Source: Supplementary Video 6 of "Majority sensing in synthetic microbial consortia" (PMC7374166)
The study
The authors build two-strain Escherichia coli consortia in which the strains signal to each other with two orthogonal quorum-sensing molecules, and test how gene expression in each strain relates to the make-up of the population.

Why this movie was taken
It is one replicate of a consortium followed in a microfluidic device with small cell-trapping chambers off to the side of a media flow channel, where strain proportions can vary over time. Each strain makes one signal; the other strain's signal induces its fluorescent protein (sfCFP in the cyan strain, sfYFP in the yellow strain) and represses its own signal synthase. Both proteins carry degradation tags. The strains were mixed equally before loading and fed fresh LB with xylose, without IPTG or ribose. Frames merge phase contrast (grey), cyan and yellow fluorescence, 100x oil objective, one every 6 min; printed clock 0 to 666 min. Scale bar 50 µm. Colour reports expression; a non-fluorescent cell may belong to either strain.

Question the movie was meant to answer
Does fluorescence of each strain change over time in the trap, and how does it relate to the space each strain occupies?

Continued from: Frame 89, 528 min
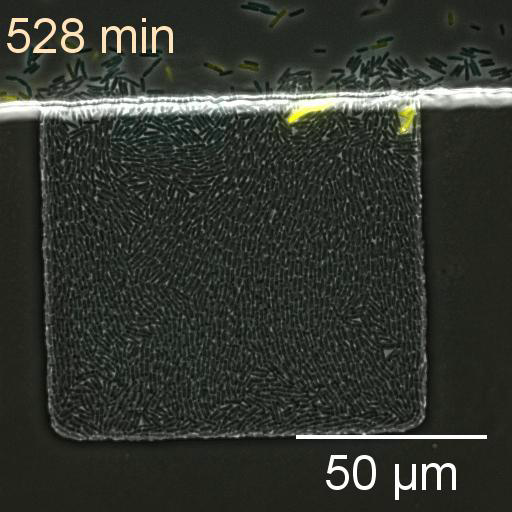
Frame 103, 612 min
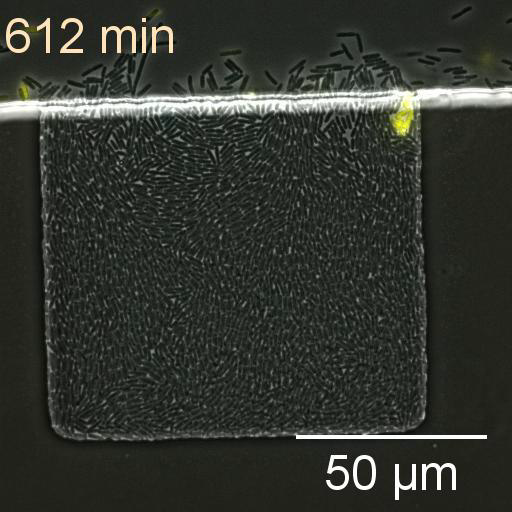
The yellow strain loses one of its last two clusters, so its only remaining foothold is at the mouth corner beside the side wall. The mid-mouth cluster keeps growing slightly deeper until 552 min, then shrinks sharply within one 6 min interval and is gone by 570 min. The balance of growth and loss I proposed at 528 min was therefore only temporary. Cyan-strain files beneath it now point straight to the mouth, probably having pushed it out.

The corner cluster broadens to about 9 µm by 564 min, then narrows and stretches through the mouth from 582 min while its inner end stays at about the same depth. Its growth probably replaces departing cells. Its sfYFP becomes stronger and more even, so washout is not preventing induction here.

The cyan strain's faint mouth sfCFP fades by about 582 min and is essentially gone by 612 min. sfCFP dims in channel cells too, fitting a drop in upstream signal, although loss of the mid-mouth cluster could contribute.

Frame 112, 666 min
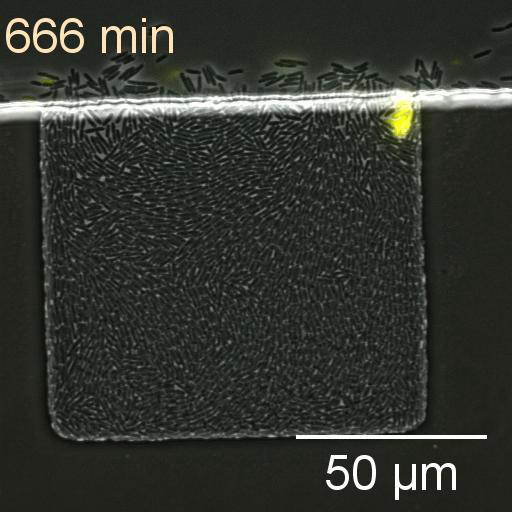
The consortium ends close to a cyan-strain monoculture, with the yellow strain holding one small refuge in the mouth corner. This cluster keeps its inner end about 10 µm deep and widens by about a micrometre, but it fills out, so its area inside the trap grows by about a third. Its growth therefore slightly outpaces loss to the channel. Cyan-strain files splay around it, probably steering much of the push from behind past it.

The yellow strain's sfYFP rises by roughly a quarter and becomes more even across the cluster, so even a few cells beside the flow remain induced, as expected with a trap full of cyan-strain signal producers. The cyan strain shows no detectable sfCFP, even beside the cluster. Few partners and a probably repressed partner synthase would both keep it dark.

Across the movie, expression switched early while the main border barely moved, and the later loss of territory did not reverse it. Fluorescence therefore reports the partner's signal rather than the strain's own abundance: the majority is dark and the minority bright.

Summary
Two E. coli strains share a trap in which each strain's signal induces its partner's fluorescent protein and represses its partner's signal synthase. This mutual inhibition should favour one signal at a time. At 0 min the cyan strain holds about 60% of the trap and expresses sfCFP, most strongly beside the dark yellow strain, which is probably producing the signal. By 30 min sfCFP has faded from the far side inward and sfYFP appears, rising fastest from about 48 to 102 min. By 132 min the yellow strain is on and the cyan strain nearly dark, although the border has hardly moved. The larger population's signal has probably taken over. After about 156 min growth displaces the yellow strain: the cyan strain undercuts it along the closed end by 264 min, drives its block toward the mouth, and breaks through it by 354 min. At 666 min one small yellow-strain cluster remains at the mouth corner, still expressing sfYFP.

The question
Fluorescence of both strains changes, but not in step with their own space. Between 0 and 132 min sfCFP falls and sfYFP rises while territories stay near 60:40; only a few dark files, at least some of them yellow strain, drain from the cyan side early on. Later the yellow strain shrinks to about a quarter of the trap (234 min), under a tenth (342 min) and below 1% (666 min), yet stays bright, and the expanding cyan strain stays dark apart from faint sfCFP near the mouth. After the switch, the majority is dark and the minority bright, as expected if the majority's signal dominates. The movie answers partly: change over time is clear, but the majority never reverses and the starting state opposes the later rule. Two companion replicates (Supplementary Videos 7 and 8) also start with sfCFP on across most of the trap and lose it, so the start may be a relic of the conditions before imaging. sfYFP increasingly hits the display ceiling after about 200 min, which hides later changes. Signals and synthases are not imaged, and most dark cells are assigned by continuity.

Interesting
First, sfCFP starts in a border-weighted gradient and retreats to a band about 10 µm wide, whereas sfYFP soon fills its block. The cyan strain's signal may reach farther or be more plentiful, or its receivers more sensitive. The pattern is clear, the cause uncertain. Receiver cells beside constitutive senders, with measured dose responses, would test it.

Second, the yellow strain is displaced from the closed end once strongly induced. Expression may cost growth, or position and chance may decide the winner. In simulated traps open on all sides, the strain holding a column's anchoring mother-cell position sets that column's identity (PMC8489724), and the closed end probably plays that role here. Companion replicates weaken a simple expression cost: in Supplementary Video 2 the cyan strain gains ground while expressing sfCFP, and in Video 7 the bright yellow strain regrows from about 8% to 11% of the trap before it is lost. Single-cell growth rates and constitutive strain markers would separate these.

Third, faint sfCFP appears near the mouth, away from the yellow block: a brief patch at 186 min, traces from 228 min, a spread from 288 min, a maximum between about 370 and 420 min, and essentially nothing by 612 min. Signal arriving from upstream traps is plausible but weakly supported, since nutrient access could raise basal expression. An isolated trap, or added signal in the medium, would test it.

